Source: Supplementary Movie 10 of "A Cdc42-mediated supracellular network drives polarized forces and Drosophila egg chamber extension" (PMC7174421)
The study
The authors image the basal side of the follicle cells, the single-layered epithelium around the germline cyst of the Drosophila egg chamber, in dissected ovaries. They use genetics, optogenetics and infrared femtosecond laser cuts to test what the small GTPase Cdc42 does to the basal actomyosin network and its mechanics.

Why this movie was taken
It is one of the single-cell laser cuts used to probe tension in the basal-medial network. The cell expresses dominant-negative Cdc42 (Cdc42DN) and is marked by the membrane marker mCD8GFP (green); non-muscle myosin II is shown by MyoII-mCherry (red). Single panel, basal view, around stage 9. The cut was made along a line parallel to the anterior-posterior axis; the methods say cut lines were set horizontal, with the view rotated to suit. The moment and exact position of the cut are not marked in the frames shown. The printed clock runs from 00:00 to 01:01 (min:s), about 1 s per frame. Scale bar 5 µm.

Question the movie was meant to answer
Does the myosin network in this cell move after the cut and, if so, in which direction, how far and how fast?

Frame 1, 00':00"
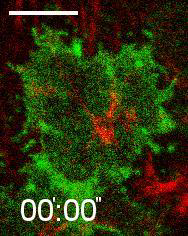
The follicle cell expressing Cdc42DN rests its basal surface on the basement membrane that encases the egg chamber. A second mCD8GFP-marked cell adjoins it on one side, while unmarked, probably wild-type cells line the rest of its margin, as at the border of a mosaic clone. In normal follicle cells at this stage, parallel actomyosin bundles run across the basal cortex perpendicular to the anterior-posterior axis, anchored to the matrix by integrin adhesions. Their MyoII rises and falls over minutes, and their tension helps restrain the egg chamber's girth so that it elongates. Cdc42 is a regulator of actin organisation, so blocking it may alter how the bundles are arranged, linked or anchored.

The cut tests this mechanically: a network under tension should recoil when severed, at a speed set by tension and drag, whereas a slack or strongly anchored one should barely move.

For now the cell shows no visible wound. Its MyoII converges on a compact cluster about 2 µm across near the middle, with a short arm, a thin oblique strand running out toward the margin and a small fragment alongside, more like an aster than a parallel array; an adjacent unmarked cell keeps straight MyoII streaks perpendicular to the cut axis. The arm's outer end continues as an mCD8GFP streak to a notch in the margin, so it probably pulls on the membrane there. One frame cannot say whether the sparse MyoII reflects Cdc42DN or a low phase of the oscillation.

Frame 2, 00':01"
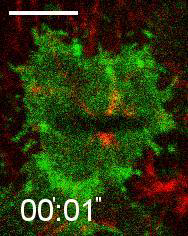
The laser has cut this cell's basal network within the last second, and the freed MyoII on the two sides has begun to separate. A dark strip roughly 7 µm long and 1 µm wide, parallel to the anterior-posterior axis, now runs through the upper part of the MyoII cluster, leaving its lower part on one side and the arm, thin strand and fragment on the other. What remains of the cluster has moved about 0.2 µm away from the cut. On the other side the arm's body has drawn back by less than 0.1 µm and the fragment perhaps by 0.3 µm, though it may also have lost material; the arm's own cut end had no counterpart before the cut. That is consistent with tension across the line, perpendicular to the anterior-posterior axis, but these shifts are small.

Most of the gap is therefore probably ablated or bleached material rather than recoil: mCD8GFP is dimmed along the strip too, so its width overstates the opening. The cell's margin and the neighbouring MyoII keep their positions, so the response is still local. Whether separation continues will show how much tension was stored.

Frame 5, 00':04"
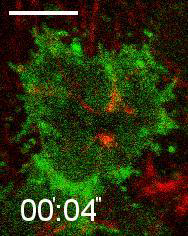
The MyoII network keeps separating across the cut, but slowly and mostly on one side. The arm's cut end draws back another 0.2-0.25 µm toward the cell margin it points to, and the thin strand and small fragment beside it shift similarly. The remaining cluster moves by 0.1 µm at most, close to the measurement noise. The MyoII gap therefore grows from about 1.3 to 1.6 µm, roughly 0.1 µm/s, so some tension was carried perpendicular to the anterior-posterior axis. The arm is probably pulled by a link toward the margin; the cluster may be anchored to the matrix, or have little pulling on its far side.

Meanwhile mCD8GFP partly refills the dark strip while MyoII does not. Membrane proteins diffuse micrometres within seconds, so this supports bleaching of a largely intact membrane over a severed cortex. The cell margin and neighbouring MyoII streaks hold position, so the recoil stays inside this cell.

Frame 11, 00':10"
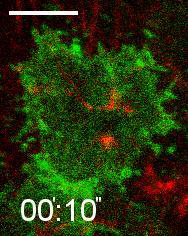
The severed network is still relaxing, but the recoil is slowing. The arm's cut end draws back about another 0.15 µm, and the ends of the thin strand and small fragment shift by a similar amount, while the cluster moves the opposite way by about 0.1 µm; MyoII in the neighbouring cell stays put, so even this small shift is real. The MyoII gap widens from about 1.65 to 1.85-1.9 µm over six seconds, roughly 0.04 µm/s, or less than half the earlier rate. Slowing like this is expected when stored tension dissipates against cortical drag and attachments. The arm's body moves less than its cut end, suggesting that it shortens toward a held point instead of sliding as a whole.

Strand, arm foot and fragment now line the cut edge, with a faint MyoII link emerging between strand and arm, so these pieces are probably coupled sideways. mCD8GFP has refilled most of the strip, leaving a small dark patch between arm and cluster, which strengthens the case for bleached but continuous membrane. MyoII has not returned to the gap, and the cell margin holds.

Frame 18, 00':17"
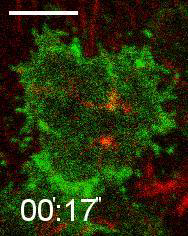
The severed network keeps relaxing, now slowly, and it begins to reorganise along the wound edge. The gap between the arm's foot and the cluster widens only from about 1.85 to 1.95 µm, but the thin strand and its link to the foot shift a further 0.1 µm or so away from the cut, and the cluster creeps about 0.05 µm the other way, while neighbouring MyoII stays still. Tension is therefore still being released, at about a tenth of the first rate.

MyoII in the link from strand to foot brightens by nearly half while neighbouring MyoII does not, and the link now runs more nearly along the wound edge. New motor recruitment or gathering of nearby filaments could each do this. The outer arm dims by about a fifth, and the mCD8GFP streak joining it to the margin notch fades by about a third. This is what one would expect if the arm had been pulling that membrane inward and now slackens, though motor loss could also dim the arm.

Two very faint MyoII lines lead from the cluster toward the nearby margin, so it probably has weak links on that side. mCD8GFP has nearly refilled the last dark patch, MyoII has not re-formed across the cut, and the rest of the margin holds.

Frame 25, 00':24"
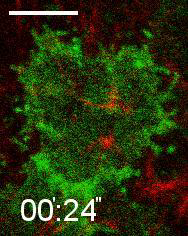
The severed network is approaching balance but still creeps. Over these seven seconds the strand and its link retreat by a further 0.05-0.1 µm and the cluster moves about 0.05 µm the other way, while the gap at the arm's foot stays near 2 µm. Recoil has fallen to roughly 0.01-0.02 µm/s, so most releasable tension is spent and what remains is probably borne by attachments on each side.

The main change is in how the pieces connect. Along the arm-side wound edge, MyoII in the strand, link, arm foot and fragment now reads as a nearly continuous thin line. The link has gained more than half its MyoII signal since about 10 seconds while neighbouring MyoII has faded slightly, which favours real accumulation, either by recruitment or by contraction gathering filaments, and strengthens the case for sideways coupling roughly parallel to the anterior-posterior axis. The mCD8GFP streak beyond the arm continues to fade, in step with a slackening arm.

The cluster's oblique MyoII extension, about 1 µm or more long and pointing away from the cut, is clear in the last second or two. It follows a line already faintly present after the cut, so it is probably an existing weak link rather than a new one. No MyoII bridge has formed across the cut, and the margin otherwise holds.

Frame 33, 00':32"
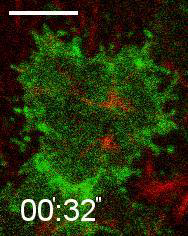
The severed network completes its slow relaxation. The strand and link retreat by a final 0.05-0.1 µm and the cluster by barely 0.03 µm, and by about 30 seconds movement across the cut has stopped, with the arm's foot and the cluster about 2 µm apart. No MyoII bridge crosses the cut, and nothing pulls the two sides back together.

On the arm side the pieces instead draw together along the wound edge. The fragment moves about 0.1 µm closer to the arm's foot, continuing a gradual approach since the cut, so the two now read as one broader patch. The MyoII line from strand to foot persists with little loss; its patchiness in single frames is mostly noise. Contraction along the wound edge, roughly parallel to the anterior-posterior axis, would explain both.

The cluster's oblique extension reaches roughly 2 µm and keeps its path, and beyond the strand faint MyoII rays run on to the lateral margin. These are probably real, sparse links that could help hold the cut pieces, though their load is unknown. The mCD8GFP margin holds.

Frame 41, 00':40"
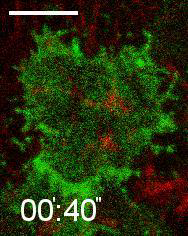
The severed network is now in balance across the cut: neither the strand, the arm's foot nor the cluster shifts beyond the noise over these eight seconds, and the two sides stay about 2 µm apart. This plateau follows about 30 seconds of slowing creep, so the remaining tension, if any, is probably carried by attachments.

Movement continues along the wound edge instead. The fragment draws about another 0.1 µm closer to the arm's foot, and the MyoII line from strand to foot persists, as expected if this edge still contracts or compacts. A faint MyoII spot also appears beside the cluster, about 1.8 µm away on the fragment's side, close to the edge of the cut zone. It may mark local MyoII return, but it bridges nothing.

The arm's thin line toward the margin and the cluster's oblique extension remain, with second-to-second flicker near the detection limit. MyoII in the neighbouring cell is now roughly a fifth dimmer than at ten seconds, having faded gradually, so bleaching probably accounts for much of the general fading and does not show that links broke. The cell margin broadly holds, although one thin mCD8GFP protrusion at its corner beyond the fragment becomes more continuous.

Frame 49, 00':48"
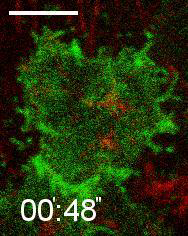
The severed network stays in balance. The arm's foot and the cluster remain about 2 µm apart with no shift beyond the noise, and no MyoII bridges the cut. Some 15-20 seconds without net movement supports attachment on both sides, although a spent, slack network would look the same.

The links persist. The MyoII line from strand to foot is as strong as at any time since the cut, and the cluster's oblique extension keeps its path. A second thin MyoII line, about 2 µm long, runs from the cluster to the near margin, roughly perpendicular to the anterior-posterior axis, and is brightest at 46-47 seconds. It follows a path along which faint MyoII had been detectable since soon after the cut, so it is probably a fine standing tether that briefly gained MyoII; its load is unknown. The faint MyoII spot beside the cluster also remains.

At the margin nearest the cluster, two mCD8GFP-rich segments that were separate become thinly joined from about 42 seconds, probably by local ruffling or protrusion. The cluster does not move as this happens. MyoII in the adjacent cell still shows distinct streaks but is dimmer than early on, consistent with gradual bleaching.

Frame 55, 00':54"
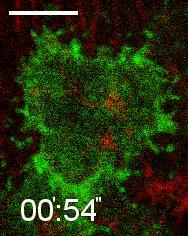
The severed network remains in balance across the cut: the arm's foot and the cluster stay about 2 µm apart, with no shift beyond the noise and no MyoII bridge. With more than 20 seconds at this plateau, firm attachment on both sides is plausible, though a spent, slack network would look the same.

The strand's link to the foot weakens in these seconds, more than the gradual bleaching would explain, while the diagonal trace toward the margin and the cluster's oblique extension stay near the detection limit on their familiar paths. The faint MyoII spot beside the cluster persists. The link may be losing motors, but seconds-long fading this close to the noise cannot show that it has parted.

The cell margin is more active than the cut network. The two mCD8GFP-rich segments nearest the cluster stay joined as a thin ridge, and a small rounded protrusion fills part of the notch beyond the arm's outer end. Local membrane ruffling or protrusion probably explains both. Neither the cluster nor the arm moves with them, so nothing links these changes to the cut's tension release.

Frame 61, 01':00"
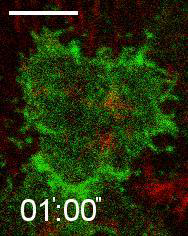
The severed network ends the first minute in the balance it reached at about 30 seconds: the arm's foot and the cluster keep their distance, and no MyoII bridge crosses the cut, although MyoII near the fragment now spreads faintly into the gap's edge. The recoil was small and perpendicular to the anterior-posterior axis. After the first second the arm's cut end moved about 0.3-0.35 µm, the strand and its link about 0.5 µm and the cluster about 0.25 µm, all slowing over roughly ten seconds and then creeping to a stop.

In the paper's control cell cut the same way, the MyoII gap widened by about 3.6 µm after the first second, against about 0.7 µm here, and the early rate was roughly two to three times higher. That comparison fits weak tension along this axis in the Cdc42DN cell, but it is one cell each, and this cell also had little MyoII at the cut.

The strand's link to the foot strengthens again at 55-56 seconds, and the cluster's looser look in the last second is within flicker. The joined mCD8GFP ridge at the nearest margin persists and runs on into the adjoining protrusion, and the small protrusion in the notch beyond the arm has grown, so membrane ruffling is likelier than defocus. The cluster does not follow either.

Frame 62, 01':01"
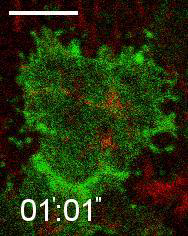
The severed network does not visibly shift in this last second, so the balance holds to the end of the movie. MyoII in the arm's foot and in the cluster stays apart with no bridge across the cut. The cluster reads as compact again, confirming that its looser look a second ago was flicker.

The strand's MyoII link to the foot is clear as a nearly continuous oblique line, with a fainter trace continuing toward the lateral margin. Its presence on the same path through most of the minute makes a persistent, sparse actomyosin link likelier than random noise, and it could help couple the arm side of the wound to the cell edge, although its load remains untested. The mCD8GFP ridge near the cluster persists without drawing the cluster along.

Within this minute, then, the cell shows a small recoil perpendicular to the anterior-posterior axis that slows over about ten seconds and stops by about thirty, followed by no visible cortical repair across the cut.

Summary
In follicle cells, basal actomyosin anchored to the matrix normally carries tension perpendicular to the anterior-posterior axis. This Cdc42DN cell begins with sparse MyoII converging on a central cluster, with an arm and thin strands, whereas an adjacent unmarked cell keeps straight streaks. By 00:01 the laser has severed the arm from the cluster, and the two sides start to separate. Separation slows from roughly 0.1 µm/s over 00:01-00:04 to 0.04 µm/s over 00:04-00:10 and then creeps to a stop by about 00:30, as expected when stored tension dissipates against drag and attachments. mCD8GFP refills the dark strip by about 00:17, suggesting bleached but continuous membrane over a cut cortex.

Meanwhile MyoII gathers into a thin line along the arm-side wound edge, and the fragment draws toward the arm's foot. From about 00:30 the two sides hold about 2 µm apart, probably by attachments, although a spent, slack network would look the same. Faint MyoII rays on both sides keep their paths throughout, flickering near the detection limit, while the margin ruffles locally. By 01:01 no MyoII bridge has formed across the cut.

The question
The network moves, perpendicular to the anterior-posterior axis and on both sides. The cluster shifts about 0.2 µm in the first second and 0.25 µm more by 00:30. After the first second the arm's cut end retreats 0.3-0.35 µm and the strand beside it about 0.5 µm. Frames 00:00, 00:01, 00:04, 00:10 and 00:24 show the recoil and creep; 00:40, 00:48 and 01:01 show that it has stopped.

Measured alike after the first second, the gap widens by about 0.7 µm here, at an early 0.11 µm/s. In the paper's control cell cut along the same axis it widens by 3.6 µm at 0.29 µm/s, and in its control cut along the other axis by about 0.2 µm at 0.02 µm/s. So this cell's tension across the line looks weak. A review reports that Cdc42 inhibition misaligns stress fibres and lowers medial-basal tension (PMC7961075). One cell each, and little MyoII at this cut, leave the cause open here.

Initial speed is least certain: ablation and bleaching inflate the first second, and one-second sampling is coarse. A single cut cannot test tension along the other axis in this cell.

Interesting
First, the arm may pull on the membrane. An mCD8GFP streak joins its outer end to a notch in the margin, and it fades by nearly half between about 00:10 and 00:24 while the outer arm dims and the network relaxes. I am fairly sure of the fading, less of the cause, since an uncut cell could show it too. Cutting between arm and notch while imaging membrane in three dimensions would test it.

Second, MyoII in the link between strand and arm foot rises by more than half between about 00:10 and 00:20, while MyoII in the neighbouring cell fades slightly. Local recruitment at the wound edge, or contraction gathering filaments, could do this. I am fairly sure it is real, but not that the line bears load. Imaging F-actin and Rho activity, then cutting the line, would test it.

Third, the margin stays ragged and protrusive despite Cdc42DN, and from about 00:42 two membrane segments near the cluster join into a ridge. Follicle-cell filopodia need Abi (PMC7263567) and shorten without Cdc42 activity (PMC7961075), so protrusion may continue through an Abi-dependent route, perhaps downstream of Rac, or through incomplete inhibition. A second marked cell abuts part of this margin, so some membrane there may be its own. Uncut and control cells, Abi or Rac inhibition and a Cdc42 activity sensor would separate these.

